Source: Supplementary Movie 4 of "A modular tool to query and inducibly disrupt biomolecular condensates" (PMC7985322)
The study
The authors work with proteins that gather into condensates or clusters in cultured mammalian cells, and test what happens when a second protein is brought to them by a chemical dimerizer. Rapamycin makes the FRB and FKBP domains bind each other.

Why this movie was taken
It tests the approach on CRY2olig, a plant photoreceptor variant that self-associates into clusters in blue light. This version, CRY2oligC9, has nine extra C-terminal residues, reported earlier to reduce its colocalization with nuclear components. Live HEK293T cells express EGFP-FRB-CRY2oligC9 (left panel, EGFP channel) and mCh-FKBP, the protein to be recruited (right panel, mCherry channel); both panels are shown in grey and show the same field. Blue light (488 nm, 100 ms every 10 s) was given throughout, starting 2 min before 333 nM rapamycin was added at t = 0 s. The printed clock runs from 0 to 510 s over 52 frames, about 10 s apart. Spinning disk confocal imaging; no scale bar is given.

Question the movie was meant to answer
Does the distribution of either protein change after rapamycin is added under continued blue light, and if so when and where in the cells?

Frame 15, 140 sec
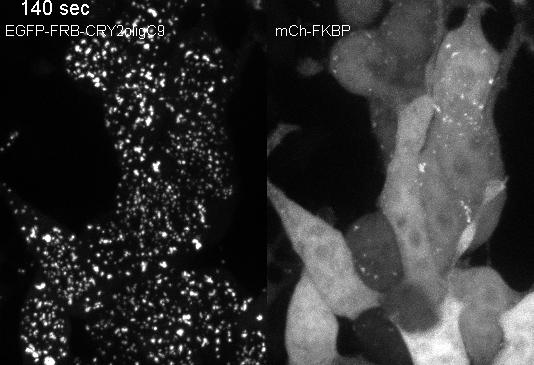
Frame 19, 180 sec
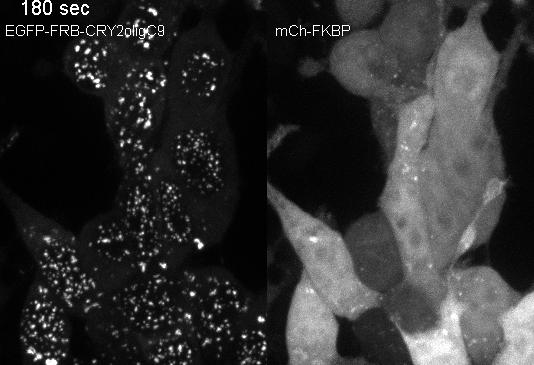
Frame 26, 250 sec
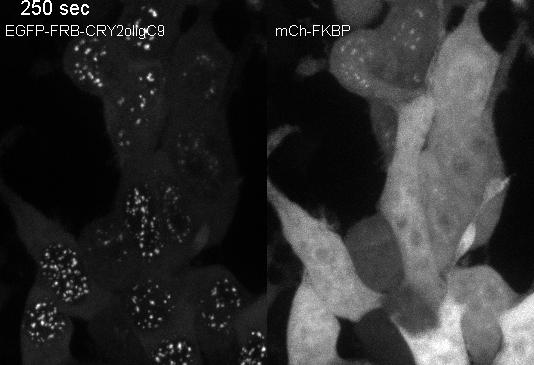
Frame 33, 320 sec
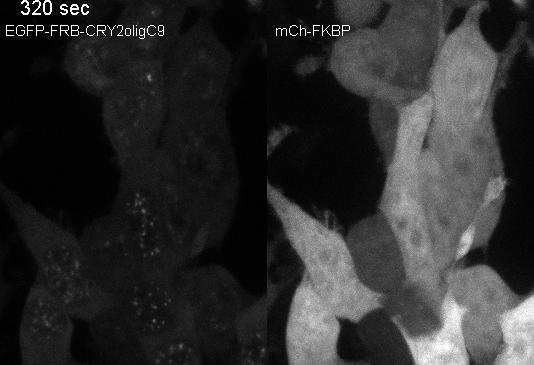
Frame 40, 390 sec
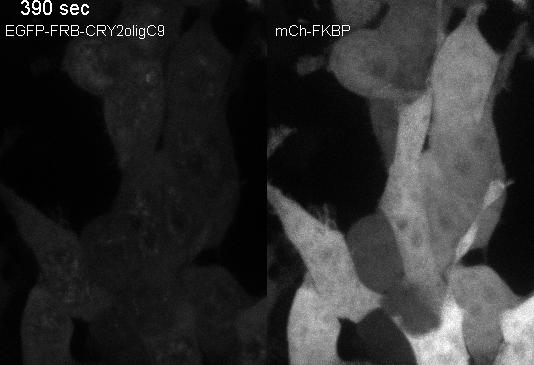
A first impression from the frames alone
Two-step dissolution: cytoplasmic CRY2olig clusters melt first, nuclear clusters one to three minutes later, each step with its own transient FKBP wave. Seen: cytoplasmic clusters are mostly gone by about 160 s (tall cells) to 220 s (lower cells), while sharply bounded nuclear sets of the same protein persist to about 250-370 s. mCh-FKBP becomes punctate, smooth, then punctate again over nuclear clusters in the round upper cells (about 200-250 s). Known: rapamycin and a protein of about 40 kDa should cross the nuclear boundary within this time, so a plain diffusion delay seems too short. Inference: cytoplasmic FRB acts as a sink that must fill before rapamycin-bound FKBP is free to engage nuclear FRB, or nuclear clusters are intrinsically more stable. The background does not predict the order.

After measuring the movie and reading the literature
Nuclear clusters dissolve about a minute after cytoplasmic ones
When a drug brings a blocking protein to light-made clusters in human cells, the clusters in the cytoplasm fall apart first and those in the nucleus about a minute later, and in five of nine cells the blocking protein could be seen gathering on the nuclear clusters in a separate, later wave.

What cannot be settled comes first. The cause of the nuclear delay needs compartment-restricted constructs or a rapamycin dose series, which these files do not contain. The one available test of the 'cytoplasmic sink', whether delay rises with a cell's EGFP-FRB level, was null (rho 0.22, p=0.57, nine cells); an earlier positive value from a biased mask is withdrawn.

What is seen: rapamycin recruits mCh-FKBP to EGFP-FRB-CRY2oligC9 clusters, which dissolve under blue light. In nine of nine cells the nuclear clusters lose half their signal later than the cytoplasmic ones, by 50-100 s, median 70 s. Drift, misregistration, bleed-through and bleaching do not explain this. Movie 3, one cell with plain CRY2olig, repeats the order; the FUS movies cannot test it.

FKBP behaviour is less uniform than the first reader implied. In five of nine cells there are two peaks: cytoplasmic clusters at 140-170 s, nuclear clusters at 200-240 s, the latter well above shifted masks (pictures). In the other four the nuclear signal is weak and broad. A smooth interval between the waves is secure in three cells; in four cells nuclear FKBP begins to rise at or before cytoplasmic half-loss, two of these being unreliable.

The best reading is late supply of rapamycin-loaded FKBP to the nucleus. If nuclear clusters were only tougher, FKBP should coat them early and linger; in the five clear cells it comes late. FKBP itself stays in the nucleoplasm throughout, so rapamycin is probably what is missing, an inference. Whether cytoplasmic FRB holds it back or the 39 kDa complex simply crosses pores slowly is open: a toy model gives a delay either way, and the reader's premise that diffusion is too fast is not secure near the commonly cited 40-60 kDa threshold. Greater nuclear stability probably contributes, since the paper reports better nuclear dissolution with C9.

The headline is already in the paper. Its text says nuclear CRY2olig clusters 'persisted for longer', and Supplementary Fig. 4a shows the order, apparently in this movie's own lower-left cell, with time labels about 1.5 min earlier than the movie clock. Figures 4-6, the Discussion and the supplement text do not describe a later nuclear FKBP wave, and nine searches found none. What remains new is small and expected: a measured delay and, in five of nine cells of one movie, a second wave of recruitment.

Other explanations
1. Slow pore crossing of the 39 kDa loaded FKBP, no important sink, about 35%. For: the reader's 'too fast' is not secure, 40-60 kDa is often cited as the effective threshold (PMC9437005); delay does not track EGFP-FRB. Against: the smooth gap in 3 cells.
2. Nuclear clusters intrinsically more stable, about 20% as main cause, likely contributory. For: slower nuclear fall; plain CRY2olig nuclear clusters last longer and C9 improves nuclear dissolution, which a pure supply model does not predict. Against: FKBP should then coat nuclear clusters early and linger; not seen in the five clear cells.
3. Clusters above or below the nucleus: under 5%; sharp ovals with nucleoli, and the paper calls them nuclear.
4. Display or optical artefact: under 5% for the order.
5. Overlapping cells read as two steps: possible for lowDim, not for roundUp, tallTop, dimRound, lowL1.

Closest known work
Nearest, opened: PMC7985322 (source): same construct, same order in words and in Supp Fig. 4a, transient FKBP recruitment in words. Left as new: a per-cell delay (median 70 s, 9 cells) and the later nuclear FKBP wave (5 of 9). Others opened: PMC5482817, CRY2olig clusters in nucleus and cytoplasm, nuclear ones at speckles, no dimerizer. PMC3844522, endogenous FKBP12 proposed to compete for FRB and limit recruitment, no nuclear delay. PMC9307855, dimerizer recruitment of nuclear proteins in 30-40 min, authors argue dimerizer diffusion across membranes is not limiting; different chemistry. PMC9437005, passive pore crossing against mass. Not opened: PMC5601944. Nine searches showed no report of sequential cytoplasmic then nuclear FKBP recruitment to condensates.

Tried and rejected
Delay rising with EGFP-FRB level (rho 0.71): withdrawn; with unbiased timings rho 0.22, p=0.57, leave-one-out 0.10-0.56. Nuclear half-time itself still rises with EGFP (0.73, p=0.02) and cytoplasmic half-time with mCherry (0.72, p=0.03) and with position in the field (0.74, p=0.02), so saturation and drug arrival confound both. Pearson texture correlation: nuclear baseline 0.07-0.39 from nucleoli, and the run failed on roundUp from a bad box; not used. Top-15% EGFP contrast drifts upward late; not used for FKBP timing. lowL2 cytoplasmic FKBP peak at 100 s is a mask failure; a check gives 200 s. Nuclear FKBP depletion as the sink: rejected, nucleoplasmic mCherry barely changes. Supp Fig. 4a as a replicate: rejected, apparently the same field.

